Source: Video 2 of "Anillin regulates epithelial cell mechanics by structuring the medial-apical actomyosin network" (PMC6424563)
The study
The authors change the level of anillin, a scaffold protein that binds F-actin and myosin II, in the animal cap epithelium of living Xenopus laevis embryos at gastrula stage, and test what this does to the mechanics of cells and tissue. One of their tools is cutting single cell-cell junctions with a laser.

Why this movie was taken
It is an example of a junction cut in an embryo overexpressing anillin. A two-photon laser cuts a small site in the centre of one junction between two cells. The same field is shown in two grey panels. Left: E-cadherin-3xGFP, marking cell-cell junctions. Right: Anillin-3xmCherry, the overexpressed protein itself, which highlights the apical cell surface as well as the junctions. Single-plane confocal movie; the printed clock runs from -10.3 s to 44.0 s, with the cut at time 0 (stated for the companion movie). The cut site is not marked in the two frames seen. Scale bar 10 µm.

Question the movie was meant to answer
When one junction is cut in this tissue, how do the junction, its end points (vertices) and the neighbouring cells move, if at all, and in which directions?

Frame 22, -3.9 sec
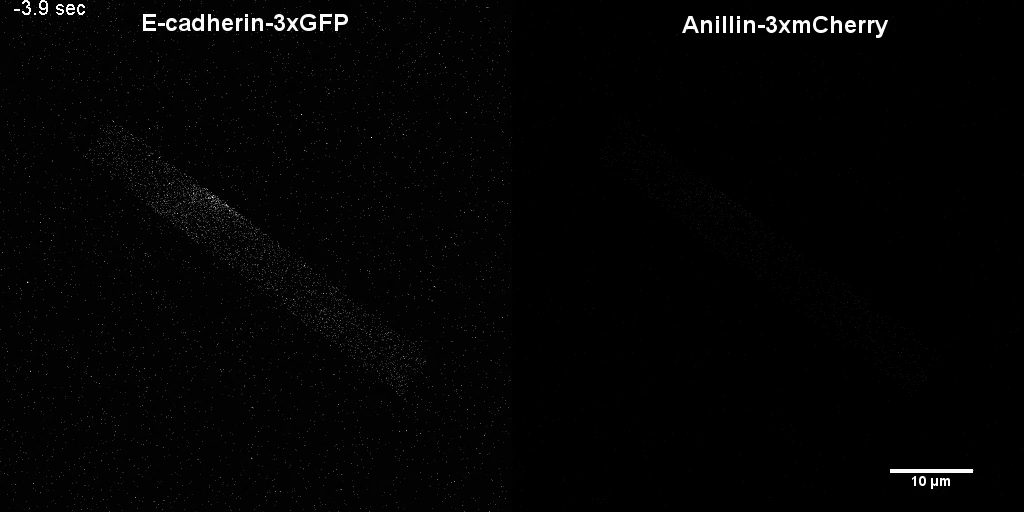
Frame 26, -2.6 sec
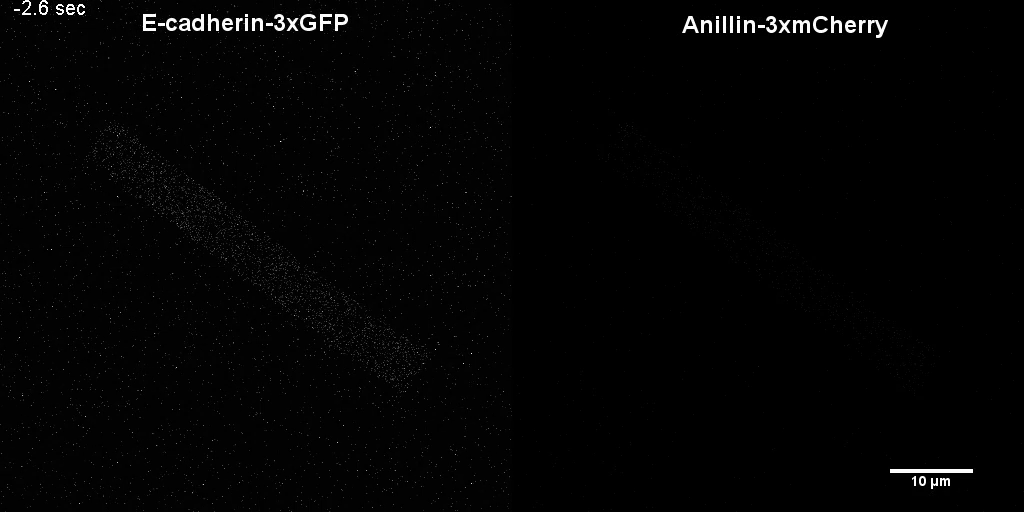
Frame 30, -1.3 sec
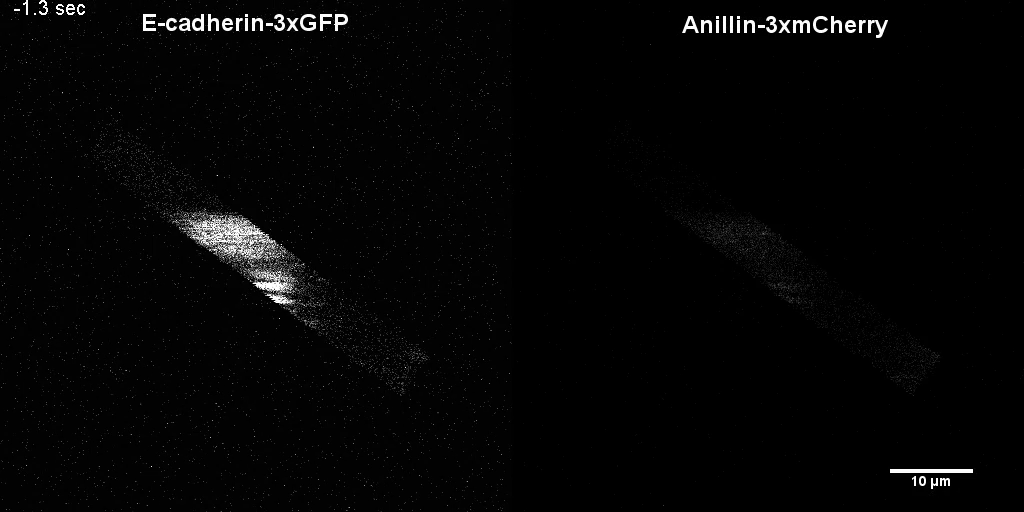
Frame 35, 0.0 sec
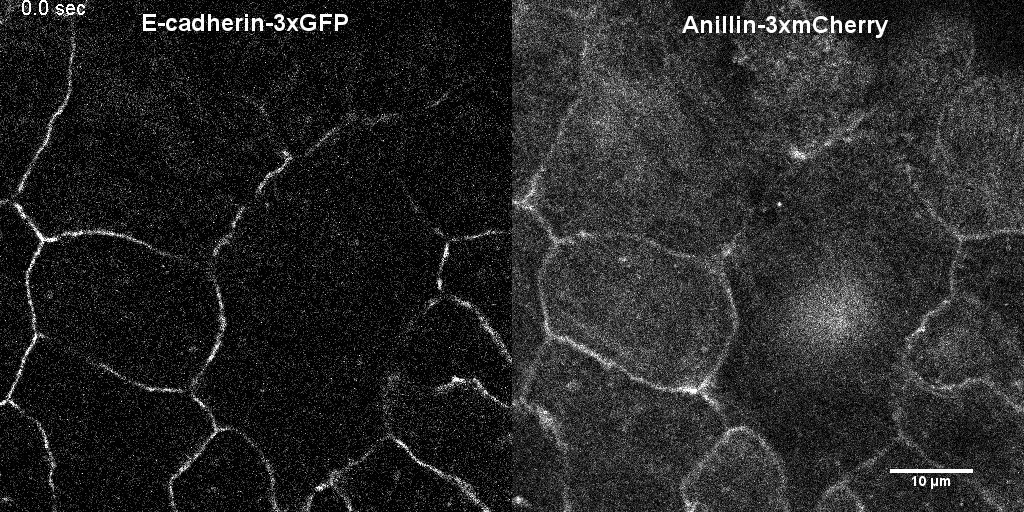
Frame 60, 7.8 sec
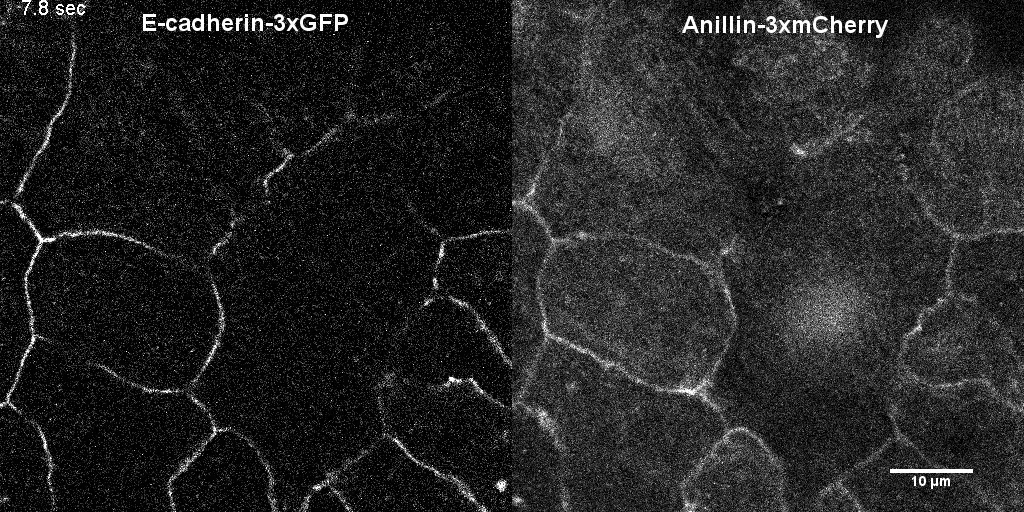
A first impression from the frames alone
Anillin is lost along much more of the border than E-cadherin immediately after the cut. Seen: at 0.0 s E-cadherin is broken over about 2-3 µm, but the anillin line is nearly absent over much more of the border and survives mainly near the two ends. E-cadherin fragments remain where anillin is gone. Inference: the actomyosin belt may have snapped and drawn back, or come apart, along a contact still held by cadherin. A belt-level recoil would then have happened inside the junction without moving the vertices, and 'no vertex recoil' would not mean 'no junctional tension'. Different bleaching of mCherry and GFP by the two-photon scan is the strongest alternative.

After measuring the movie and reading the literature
Anillin leaves a cut border before cadherin does
In one laser-cut cell border of a frog embryo, the anillin line faded at once over about 7 µm while the cadherin line broke over only 2.7 µm and peeled apart 5-10 seconds later, but with one border and one pair of tags we cannot say whether anillin left, was bleached, or moved out of focus.

One border of an anillin-overexpressing epithelium was cut, and its two labels did not break alike. In the first three images (0-2.6 s) E-cadherin is below half strength over about 2.7 µm and anillin over about 7 µm. Divided into 2.4 µm windows, 3 of 6 lost more than half their anillin and 1 of 6 its E-cadherin; none of 21 windows on four uncut borders did. The observation stands for 1 of 1 border. It is cleanest on one side: on the other, anillin was already fading before the cut.

E-cadherin follows later. It splits into two diverging lines, first beside the cut at about 5-10 s, then outward. Peeling eventually passes the early anillin gap, so the gap precedes peeling but does not limit it.

The cause is untested. Swapped tags, a lower laser dose, F-actin or myosin probes and a z-stack are needed, and none exists in the movies opened. A snapped belt drawing back should pile anillin up at the stub ends; both end patches dim instead. A bleached halo fits poorly: the scanned region was 0.36 x 4 µm, apparently laid across the border, and 2-4 µm from the cut the surface beside the line dims only 4-5% at 0 s while the line at 6-8.4 µm falls from 34 to 6. But inside the presumed scanned region anillin dips and partly refills, as bleaching would give, mCherry is very sensitive to strong two-photon light, and a bound line could recover more slowly than the surface. Movement of the belt out of the single plane is also possible. Video 4 shows red F-actin signal leaving a wounded cell beyond the scanned area, yet in Video 2 wounded cells do not dim more than neighbours. I prefer local loss of the anillin-bearing belt, at about 45%.

The recording is printed as Fig. 1F and Fig. 1-figure supplement 2A. The mismatch can be seen there at 0 s but is not discussed in the passages I read. A second anillin-overexpressing cut (Fig. 7-figure supplement 1F) leaves out the anillin channel. The paper already reports peeling and perpendicular opening; what is left as new is the earlier, longer anillin loss. Searches of titles and abstracts found no precedent.

The first reader's further inference, that hidden belt recoil undermines still vertices as a tension readout, is not established.

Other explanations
1. mCherry lost by two-photon light or heat, GFP spared (about 25%). For: steep power dependence of mCherry bleaching at 760-800 nm (PMC8775990); a bright burst in frame 30; the dip and partial refill inside the ROI. Against: loss 2-4 µm outside the ROI is confined to the line at 0 s, although diffusion could refill the surface faster than a bound line; the line does not recover (6-7.2 µm: 12, 25, 12, 16, 10, 20, 4). No wavelength is given in the Methods passage read.
2. Local height change taking the more apical belt out of the single plane (about 20%). For: single-plane movie; whole-field anillin falls from 60 to 38; far side fading before the cut. Against: abrupt step beside the cut, little change in the surface alongside at 0 s.
3. Belt snapped and drew back along the border (about 10%). Needs pile-up at stub ends. Came out against: line total 74 to 60 and upper vertex 56 to 50, lower vertex patch 49 to 45, and the lower patch stayed in place.
4. Detection threshold alone: rejected. With E-cadherin's fractional loss anillin at 6-8.4 µm would be about 26; it is 12, null sd 3.7.

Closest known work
Nearest, opened: PMC6424563 (source). Same recording; E-cadherin peeling and perpendicular opening are reported there. Left as new: only that the anillin line is lost over a longer stretch and earlier than E-cadherin, in this one border. PMC8775990 (opened by keyword): mCherry two-photon bleaching; supports the bleaching rival, no junction cuts. Not opened, abstract openings only: PMC5361196 (cadherin tension in Xenopus epithelium), PMC6258672 (force and E-cadherin levels in fly). Searches found no matching report, within titles and abstracts. From memory only, untested: fly nano-ablation work with actin disrupted while cadherin clusters remain.

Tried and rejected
First trace had spurs. First profiles were biased low near 11 µm by debris; masked and redone. Strip-shaped bleach test found the same 6% anillin drop inside and around the displayed strip, but that strip is probably a zoomed ROI, so it does not count against bleaching. Video 8 as red F-actin control: dropped for the label mismatch. Video 1 scale read by eye because automatic bar detection failed. Prediction that wounded cells dim more than neighbours in Video 2: failed. Idea that the anillin gap predicts the limit of peeling: dropped.

